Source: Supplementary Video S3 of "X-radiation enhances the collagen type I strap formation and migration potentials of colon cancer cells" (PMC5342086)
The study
The authors expose human colon cancer cell lines to X-rays (5 Gy) or sham treatment, and study how the cells move, adhere and interact with collagen type I, including whether they pull its fibres into aligned bundles ("straps"). Cells were evaluated 5 days after irradiation.

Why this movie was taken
It belongs to the time-lapse series used to watch individual cells and the collagen matrix around them. The cells are SW480, from a primary colon adenocarcinoma, irradiated with 5 Gy and seeded on top of a collagen type I gel; time-lapses were started about 30 min after seeding. Single panel, phase contrast, 10x/0.25 NA objective, no fluorescent marker; grey levels reflect optical differences only. The series lasts 4 h; the stated interval is 120 s, which fits the 121 frames. No clock or scale bar is visible. The file has no caption of its own; it was matched to this video by file order and frame count.

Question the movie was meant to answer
How do irradiated SW480 cells behave on a collagen gel over time, and does the matrix around them change or not?

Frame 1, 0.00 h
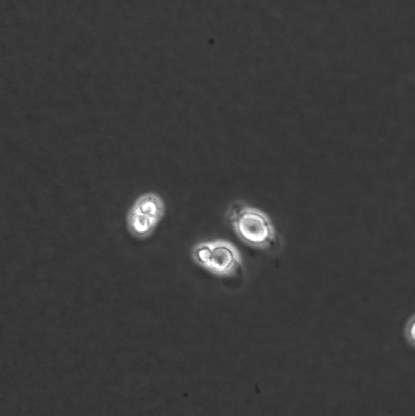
SW480 cells, an epithelial line from a primary colon adenocarcinoma, are at the start of re-attaching to collagen type I, about 30 min after being seeded on the gel. Carcinoma cells normally grip such fibrils through collagen-binding integrins such as α2β1; actin polymerisation then pushes out protrusions, and myosin II tension passes through the adhesions into the gel. If that traction is strong and sustained, fibrils are drawn in and aligned into straps. The experiment asks whether cells that received 5 Gy, a dose expected to break DNA and leave many survivors arrested or enlarged by day 5, still spread, move and pull on the matrix.

At this moment the cells are mostly rounded and tall, so they refract strongly and look phase-bright, which fits weak, early adhesion. One cell is probably further along: thin, low-contrast cytoplasm extends from opposite ends of its round body, suggesting the first spreading. Its neighbour has a large and a small lobe with a faint skirt on one side, and a third body is two-lobed; these could be cell doublets, large blebs or irregular irradiated cells, and one frame cannot decide. The collagen looks uniform, with no visible straps, although single fibrils would escape this low-magnification objective.

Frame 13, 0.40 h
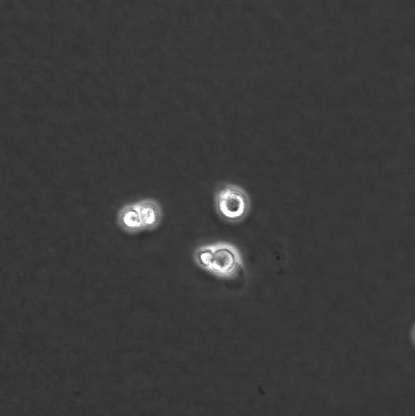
The spreading cell polarises and pulls on the gel, then loses its grip and snaps into a ball, and the collagen springs back. For about 20 minutes it builds a thin front, probably an actin-driven lamella, at the end away from its two-lobed neighbour, while a narrow tail holds the opposite end. Meanwhile the gel around it creeps inward by a few hundredths of a cell diameter. Within the last two minutes the body jumps about two-thirds of its diameter to where the front lay and becomes round and phase-bright, with both extensions gone.

In that same step the gel texture moves outward from the cell's old position, by about an eighth of a diameter beyond both ends of its long axis and still measurable several diameters away, but little across that axis. A speck behind the tail probably moves about a third. Elastic recoil explains this best: tension, most likely from myosin II, had been held between front and rear adhesions and stored in the fibrils until the rear gave way. So this cell could pull collagen strongly.

The doublet and the skirted two-lobed cell are each carried about a tenth of a diameter outward with the gel, so both rest on it. Before this the doublet turns steadily as a unit, keeping its cleft, which favours a loosely attached pair over transient blebs. No strap is visible.

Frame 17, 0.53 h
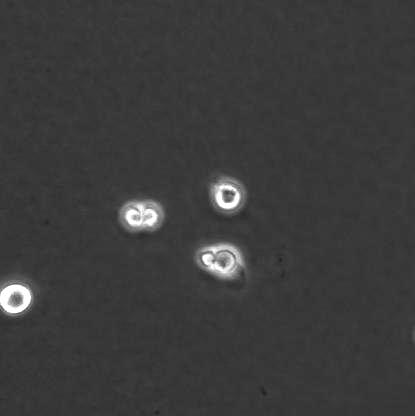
The round cell that lost its grip has not gone passive: it keeps moving away from its two-lobed neighbour, covering about a quarter of its diameter in eight minutes. A small, thin lip shows on its leading side, so it probably retains front-rear polarity and is gripping weakly with a new actin-driven front. The gel around its old site settles outward slightly for two more minutes and then stops, the end of the recoil. A faint oblique streak marks the ground the cell has left, close to its former long axis. It could be cell residue or collagen left partly aligned, since collagen gels keep some of the deformation that cell forces cause (PMC6472805, PMC5635002); it is too faint to call a strap.

A different cell enters the field, smooth, round and very phase-bright, and travels nearly a full body diameter in two minutes. That is several micrometres per minute if the cell is of ordinary size, much faster than carcinoma cells usually crawl. With no visible protrusion, it is probably unattached and carried by the medium.

The doublet rotates further until its lobes lie level, the cleft intact, and gains no spread edge. The skirted two-lobed cell stays anchored.

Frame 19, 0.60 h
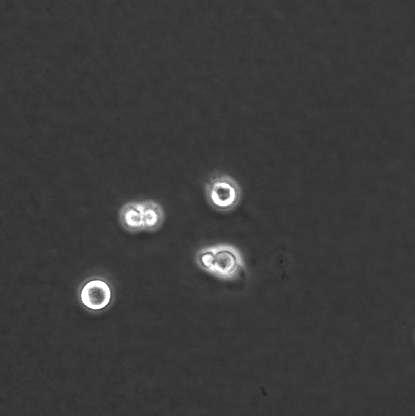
The very bright round cell is still not gripping the collagen, and its path strengthens the view that the medium is carrying it. In the first two minutes it shifts about half a diameter; in the next two it veers and covers more than two diameters, roughly 20 µm per minute if it is of ordinary size. It stays smooth and round, with no protrusion to drive such a change of speed and direction. A loose cell rolling over the gel or hovering just above it would behave this way.

The other cells are not swept along, so they probably have at least weak adhesions. The doublet stops turning and holds its place, perhaps because new integrin contacts are tethering it, though four minutes could be a mere pause. The cell that lost its grip edges on in the same direction by about a sixth of its diameter, with only a faint lip ahead, consistent with slow crawling on limited contact. The skirted cell stays anchored, and the collagen shows no straps.

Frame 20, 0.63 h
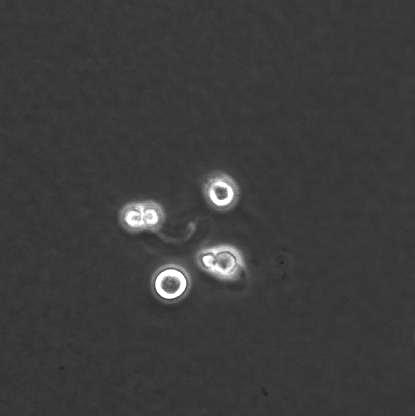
The very bright round cell is still being carried rather than crawling: it travels more than two diameters again in two minutes, now toward the skirted cell, without touching it. It stays smooth and has no protrusion, and its slightly larger outline could mean a change of height above the gel.

A faint, curved strand with a thicker end appears within the same two minutes, running from the edge of the doublet into the space between the cells. It is blurred and slack, whereas a collagen strap under tension should be straighter, and the doublet neither spreads nor moves as it would if pulling hard. Floating debris or a loose fibre brought by the medium and perhaps snagged there is the likeliest source; a membrane tether is possible.

The doublet holds its position and angle, so its pause now spans about six minutes and tethering becomes more plausible. The cell that lost its grip barely advances, its thin rim still extended ahead, and the skirted cell stays anchored.

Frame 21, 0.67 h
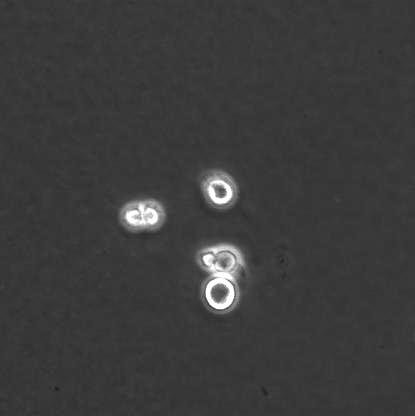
The drifting round cell has run up against the skirted cell, the first contact between separate bodies in this movie. It covers nearly one and a half diameters in two minutes, still smooth and without a visible protrusion, so the medium probably delivered it. The bright band where they meet may be merged phase halos, so it does not prove a cell-cell junction. Whether they stick, through cadherins or other surface molecules, depends on whether the newcomer now stays. The skirted cell keeps its place, consistent with real anchorage to the collagen, although its near margin is partly masked or pressed in.

The curved strand vanishes within the same interval, and the doublet neither recoils nor turns. This strengthens the case for passing debris or a loose fibre, and argues against a tensed collagen strap. The doublet has now held still for about eight minutes, as expected if tethered. The cell that lost its grip creeps by less than a tenth of its diameter, its thin rim retained. The gel still shows no straps.

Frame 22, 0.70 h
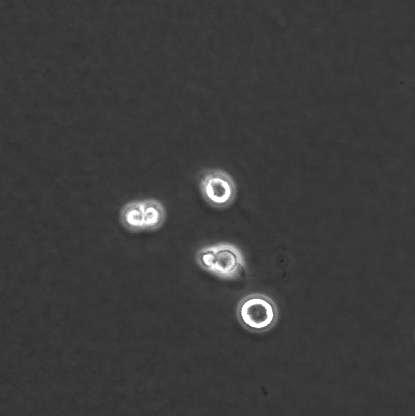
The drifting round cell has come off the skirted cell, so the contact formed no lasting bond. They touched for less than four minutes. A clear gap of about half a body diameter now separates them; the newcomer is still smooth and round, with no visible strand joining the two. Cadherin junctions usually need minutes of sustained contact and actin support to strengthen, and a brief bump probably gave too little of either. With no protrusion to move it, the cell was most likely carried off by the medium, still without a firm hold on collagen.

The skirted cell is not dragged along, which supports real anchorage to the gel. Its near margin is smooth and slightly bulging, so the earlier masking or pressing was temporary. Both lobes now appear within one continuous teardrop outline, which could be one irregular cell or a tightly joined pair.

The doublet has held still for about ten minutes. The cell that lost its grip creeps on by less than a tenth of its diameter, and no straps appear.

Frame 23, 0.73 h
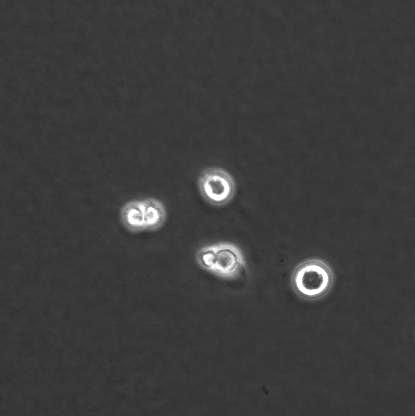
The drifting round cell still has no hold on the collagen. It travels more than one and a half diameters in two minutes, veering past the skirted cell and further away from it, smooth, round and without a protrusion. A fixed speck beside its path stays put, so the gel is not moving under it. Even after about 75 minutes on or near the gel, if it was seeded with the others, this cell probably has too few engaged integrins to resist the medium. Radiation damage could contribute, but a late-settling cell would look the same.

The cell that lost its grip creeps on by about a tenth of its diameter. Its thin leading lip is less distinct while its front margin hardly advances, so the body is probably drawing up into the lip, a small crawling step. The skirted cell keeps its place and skirt, the doublet has now held still for about twelve minutes, and no straps appear.

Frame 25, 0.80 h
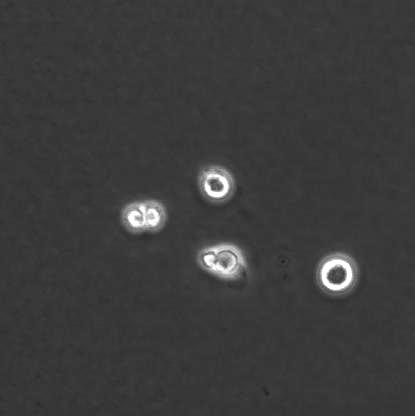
The drifting round cell still has no firm hold on the collagen, but it travels much more slowly. It moves about a third of a diameter in the first two minutes, then turns and covers about half a diameter in the next two, away from the skirted cell, against more than one and a half diameters in the interval before. Gentler flow would explain this, and so would weak, short-lived contacts dragging on a rolling cell. The turn, renewed acceleration and lack of any protrusion argue against crawling or stable adhesion.

The cell that lost its grip advances by about another tenth of its diameter relative to the fixed specks, and a thin lip shows more clearly again at its leading margin. This fits repeated small steps, in which actin pushes out a front and the body follows, though the change is slight.

The doublet has now held still for about sixteen minutes, strengthening the case for tethering. The skirted cell stays anchored, and no straps appear.

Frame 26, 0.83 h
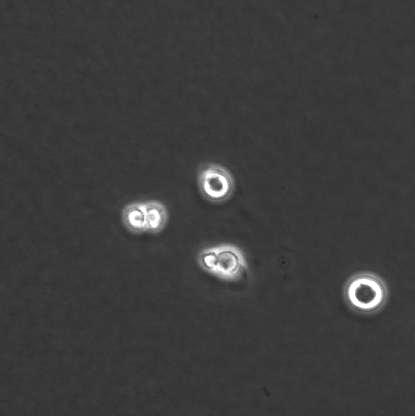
The drifting round cell is picking up speed again, so any brief contacts that slowed it have not matured into adhesions. It covers about one diameter in two minutes, roughly double the previous interval, heading further from the skirted cell with no protrusion or trailing tether. Cells that are gaining integrin grip should slow and flatten, so uneven flow of the medium now explains the earlier slowdown better than drag from the collagen. Its bright ring is slightly wider, which may mean a small change in height above the gel.

The cell that lost its grip pushes its thin lip out a little further at the leading margin while its rear edge barely moves. This slight elongation fits the protrusion phase of the small steps seen before, probably driven by actin, with the body yet to follow.

The doublet has held still for about eighteen minutes, the skirted cell stays anchored, and no straps appear.

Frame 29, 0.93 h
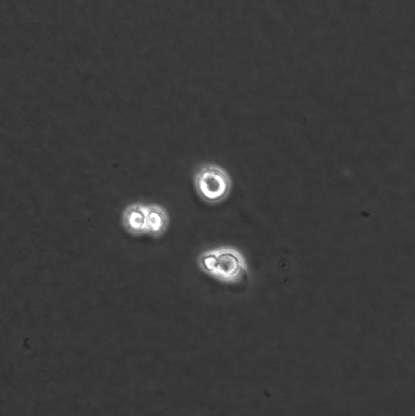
The drifting round cell leaves without having gripped the collagen. It turns and moves about half a diameter in two minutes, still smooth and without a protrusion, then is gone from the field within the next two. It probably passed the nearby edge, at a speed it has shown before, though its exit falls between frames. Dark particles also travel through the field, one in a different direction from the cell, which supports uneven movement of the medium.

Relative to the fixed specks, the cell that lost its grip shifts its body by roughly an eighth of its diameter toward its earlier lip. The lip is now less distinct, so the body has probably contracted into it, completing the small step expected.

After about twenty minutes' rest, the doublet may tilt by several degrees in the last interval, which would mean its tethers still allow pivoting, but the change is small. The skirted cell stays anchored, and no straps appear.

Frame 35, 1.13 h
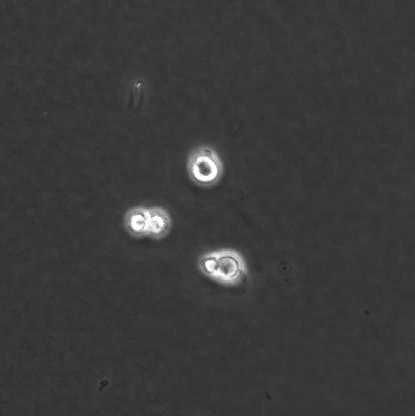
The cell that lost its grip is now crawling more persistently. Over twelve minutes it covers about half its diameter relative to the fixed specks, away from the skirted cell, without any sudden jump. Its front thickens into a wider, textured lip that stays ahead of the bright body, and the outline becomes slightly elongated. Actin protrusion and body advance are therefore probably running together instead of in separate small steps. The gel around it is not drawn in measurably, unlike during its first spreading, so this crawling probably runs on much lower traction.

In the doublet, one lobe changes from a clear ring to a mottled, shifting pattern, which could be cortical blebbing or early reshaping; slight changes in height or focus could contribute. The doublet stays in place and its possible tilt does not grow into a turn.

The skirted cell remains anchored. A pair of short, thin streaks appears only in the last frame, far from any cell, while dark particles keep drifting; this is probably floating material, not a strap. The faint oblique streak on the cell's old ground stays fixed in the gel, and more of it shows behind the cell as it moves off, so it was probably laid down or left under the cell. It does not sharpen into a strap.

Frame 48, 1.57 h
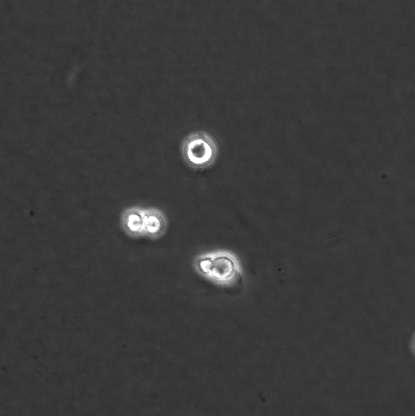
The crawling cell is losing its polarised shape, so its more persistent crawling has not led to spreading. Relative to the fixed specks, it advances a little over 0.4 of its diameter in 26 minutes, less than half its previous average speed. Its textured front lip is clear at first, shrinks from about 1.33 h and is indistinguishable by 1.50 h. The rear gains on the front, leaving an almost round, phase-bright cell that barely advances in the last four minutes. Myosin II has probably contracted the body into its lip while actin protrusion faded. It could be a pause before a new front forms.

The doublet and skirted cell shift only together with the specks, meaning the field moved rather than the cells. The doublet keeps its cleft and mottled lobes without spreading, so its surface changes have not brought firmer adhesion.

The pair of streaks has gone. A straight dark rod lies at the crawling cell's rear at 1.17 h, between the cells at 1.20 h and beyond the skirted cell at 1.23 h, then leaves; it is debris carried across, perhaps the same object as the streaks, and the cells do not respond. The fainter oblique streak is different: it stays fixed in the gel and unchanged, with no thickening into a strap.

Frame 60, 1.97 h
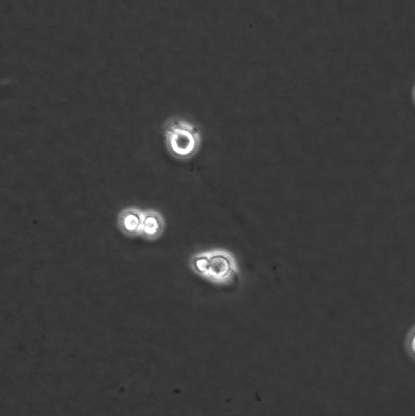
The crawling cell was only pausing: it repolarises and rebuilds an actin-driven front. A faint rim appears by about 1.70 h on the side away from the other cells and widens by 1.90 h into an irregular, textured lip. Relative to the fixed specks the body advances roughly 0.4 of its diameter in 24 minutes, without a jump, and its path seems to bend toward the lip as this enlarges, so the new front probably steers it. Tiny dark specks emerge behind its rear and stay put; they may be fragments shed from rear adhesions or debris it has uncovered. The body remains tall and phase-bright, so motility has returned without full spreading.

The doublet keeps its cleft and the skirted cell its hold; slight shifts are mostly the field moving, which probably also brings cells into view at its edge. The faint oblique streak between the crawling and skirted cells is stationary and lies where the crawling cell first pulled and later travelled. It is a lasting mark rather than passing texture, but its contrast does not grow, so residue and a weakly aligned collagen bundle remain equally possible.

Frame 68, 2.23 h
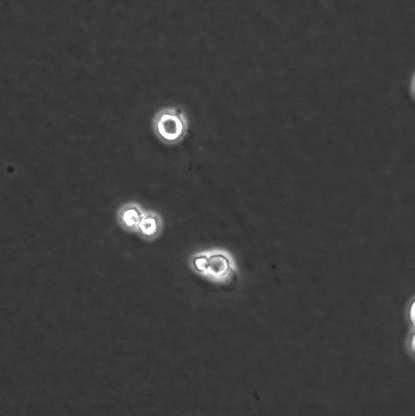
The crawling cell follows the front it had rebuilt, then uses it up, so another protrusion-and-contraction cycle ends without spreading. Over 16 minutes it advances about half its diameter relative to the fixed specks, faster on average than before and without a jump. The textured lip shrinks as the body catches up, leaving a nearly round, phase-bright cell with only a small remnant. Myosin II is probably drawing the body into the lip as actin protrusion wanes. The specks left behind are not dragged after it, so this motility, unlike the first spreading, shows no sign of displacing the gel.

The doublet turns again, by roughly 15° after about 2.07 h, with its cleft intact. The lobe nearer the skirted cell moves little while the other swings around it, suggesting that an uneven, pivoting contact limits the tethering proposed earlier.

The skirted cell stays anchored. At the field edge, a bright body shows beside another cell at 2.03 h, is gone in the next frame, and one shows there again at 2.23 h; these are probably loose cells carried past, and nothing shows that they adhere. No strap forms.

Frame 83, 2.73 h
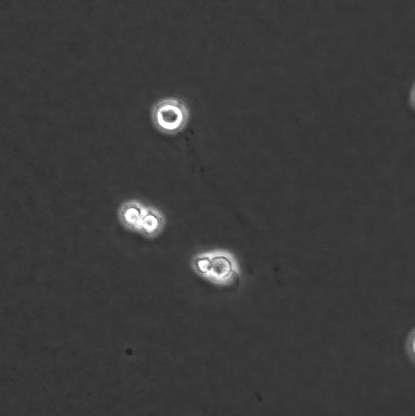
The crawling cell is idling more than migrating. Relative to the fixed specks and the skirted cell, it advances only about a quarter to a third of its diameter in 30 minutes, well below its previous speed, and stays round and phase-bright. Only a narrow rim remains, and no broad, textured front has formed, so actin protrusion has probably stayed weak or poorly polarised since the last contraction. Dark specks now make a sparse trail behind it. They stay in place as the cell leaves, so they are probably shed membrane or uncovered debris. The trail continues into the older oblique streak, so the two together mark the whole path back toward the site of the first pull. The streak keeps the same faint contrast; a strap under growing tension should sharpen.

The doublet rocks by a few degrees and returns, and late in the interval its cleft looks more filled. Its lobes may be pressing together or blebbing there, without spreading on collagen.

The bright body beside the edge cell is gone two minutes later and one shows again briefly at 2.37 h, so no lasting bond forms. A particle drifts past the central cells without their following, consistent with their being held.

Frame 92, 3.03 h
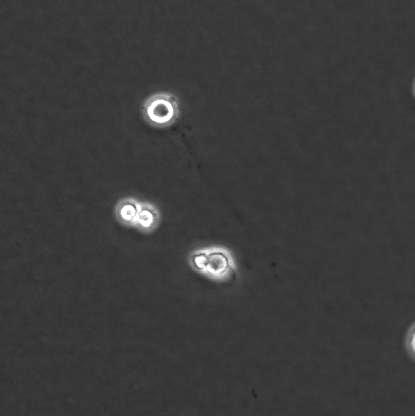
The crawling cell remains in its slow phase, with weak polarity and no spreading. Relative to the fixed specks and the skirted cell, it advances only about a fifth of its diameter in 18 minutes. It stays round and phase-bright; its edge is briefly rougher on the leading side around 2.93 to 3.00 h, perhaps a small actin protrusion, but no broad lip follows.

Behind it, the trail reads as a thin, curved, beaded line reaching close to its rear and running on into the oblique streak, although its contrast varies between single frames. The older specks keep their spacing from fixed marks in the gel, so the cell is not visibly reeling them in. Retraction fibres or membrane left along its path explain the beads well; the smoother stretch on the ground of the first pull could also be collagen left aligned there. Neither tightens or thickens.

The doublet rocks slightly and its lobes end more clearly ringed, so the filled cleft seen before did not develop into fusion or spreading. The skirted cell stays anchored.

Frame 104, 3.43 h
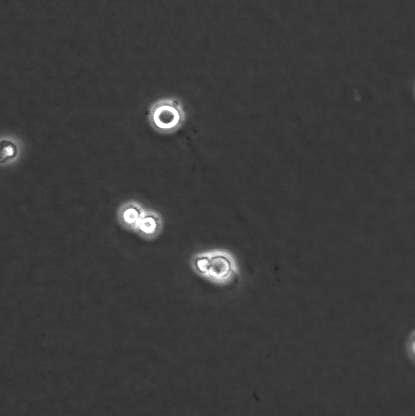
The crawling cell has stopped migrating forward and may be slipping back. Relative to the fixed specks, its body shifts by roughly an eighth of its diameter toward its own trail over 24 minutes. It stays round and phase-bright, with only a thin, uneven rim on its former leading side. Without a sustained actin front, elastic recoil of retraction fibres or weak rear contraction could draw it back, though the displacement is small. The line behind it persists: at 3.40 h it runs faintly from the cell's rear to the ground beside the skirted cell, and its contrast is no stronger than before. It is therefore a stable deposit or weakly aligned collagen, not a strap being tightened.

The doublet turns by about 10° with its cleft intact. This time the lobe nearer the skirted cell moves more, so neither lobe seems to be a permanent pivot, and the pair remains loosely held.

The skirted cell keeps its grip. Another rounded cell appears at the field edge within the last two minutes, too abruptly for ordinary crawling, so the medium probably carried it in.

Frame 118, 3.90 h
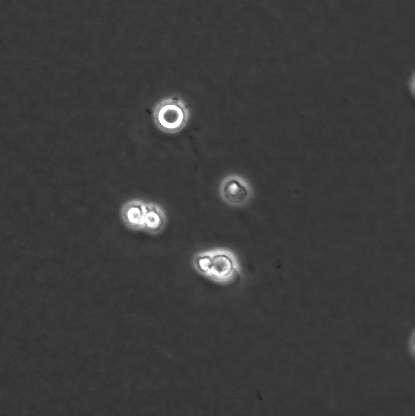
The newcomer that came in at the field edge is probably a loose cell that lingers against the doublet without making a lasting bond. It crosses several diameters in about four minutes, slows while it passes along the doublet from the outer to the inner lobe for about eight minutes, then separates by 3.67 h and moves off fast. Later it slows between the crawling and skirted cells and changes direction, so weak collagen contact is possible but unproven. An off-centre bright patch keeps changing position, suggesting a tumbling or blebbing cell, and its dull, uneven body could mean poor health.

The doublet rocks and ends turned by about 10–15°, cleft intact; the visitor may have nudged it, but it turned before without one. The formerly crawling cell slips slightly further toward its trail, exposing a speck at its old front. It has no new lamella, so it remains unpolarised.

The skirted cell stays anchored. Curled strands beside it at 3.67 h are gone by 3.73 h, as floating debris would be. The faint line on the crawling cell's path stays fixed in the gel, without thickening, although the passing newcomer hides part of it late on; no new strap is evident.

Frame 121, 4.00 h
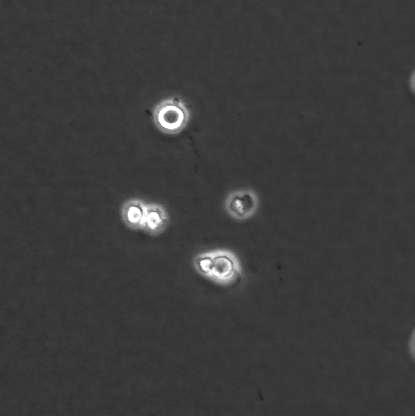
The late newcomer still lacks a firm hold on the collagen. It moves roughly a fifth to two-fifths of its diameter per two minutes, first away from the doublet, then partly back in the last interval. Its bright patch shifts stepwise around the body, which favours a loose cell tumbling in uneven flow over one crawling, though blebbing could contribute.

The formerly crawling cell stays round and in place, so its slip has paused and no new actin front has formed. The speck line behind it neither tightens nor thickens. The doublet keeps its cleft, with only mottling changing in one lobe, and the skirted cell stays anchored.

Over four hours, then, these irradiated cells hold the gel unequally. One pulled hard enough at first for the collagen to spring back when it let go, and afterwards crawled in cycles without displacing the gel visibly. It leaves a faint lasting line on its path, which may be cell residue or weakly aligned collagen, but no convincing strap forms. Force was therefore present but not sustained; without a sham-treated movie of these cells, this field cannot show whether radiation is the reason.

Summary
SW480 cells must grip collagen through integrins, push out actin-driven fronts and contract with myosin II before they can pull fibres into straps. In this field one cell gets as far as pulling. It polarises while the gel around it creeps inward; between 0.37 and 0.40 h its rear hold fails, it snaps into a ball, and the collagen springs outward by about an eighth of a cell diameter beyond both ends of its long axis, carrying the neighbouring cells along. It then crawls in protrusion-and-contraction cycles without visibly displacing the gel: a front lip widens around 1.13 h, fades by 1.50 h, is rebuilt by 1.90 h and is mostly used up by 2.23 h. It ends about four diameters from its start, nearly all of that covered by 2.23 h, and stays tall and phase-bright. It then idles, slips back slightly after 3.03 h and has no new front at 4.00 h. The doublet turns and rocks without spreading, so its hold is loose. The skirted cell stays anchored throughout. Loose round cells drift past, touch others briefly (0.67 h and about 3.5 h) and leave without lasting bonds.

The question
The movie answers this partly. The irradiated cells behave differently from one another: one pulls, lets go and crawls intermittently, one stays anchored, a pair pivots and others stay loose; none spreads broadly. The matrix does respond. Its recoil at 0.40 h, best seen by comparing 0.37 with 0.40 h, shows that an irradiated cell strained the collagen over several diameters. That change is largely elastic. What lasts is a faint line from the site of the first pull to the crawling cell's rear, visible from about 0.5 h on the vacated ground and never stronger later. Its beaded end is probably cell residue; the smoother stretch could be residue or collagen left aligned, as collagen gels can keep part of a cell-made deformation (PMC6472805, PMC5635002). No convincing strap forms. Phase contrast at 10x could miss single fibrils. With few cells, four hours and no sham movie of SW480, the effect of radiation cannot be judged.

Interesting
The recoil is directional: gel moves outward along the cell's long axis even several diameters away, but hardly across it at a distance. This fits a contractile dipole whose force travels far along fibrils. I am sure of the recoil but unsure how far it reflects myosin II. Beads in the gel, with a myosin inhibitor, in sham and 5 Gy cells would test both force and dose.

The crawling cell migrates while round and leaves a beaded trail. This could be low-adhesion, amoeboid-like movement that sheds retraction fibres or migrasomes. The motion is clear, the nature of the trail is not. Membrane dye with collagen reflection imaging would separate residue from aligned fibrils.

The doublet's outline becomes slightly more notched by 2.23 h. It may be two daughter cells loosening after a slow or incomplete division, though its changing orientation could also alter the outline. Confidence is low. Live DNA and tubulin labels would show nuclei and any midbody.

The skirted cell keeps a small bright lobe and a larger ring inside one outline for four hours. It could be a cell-in-cell structure, a tightly joined pair or one irregular, multinucleate cell. Confocal imaging of membrane, nuclei and E-cadherin, compared between sham and 5 Gy, would separate these.

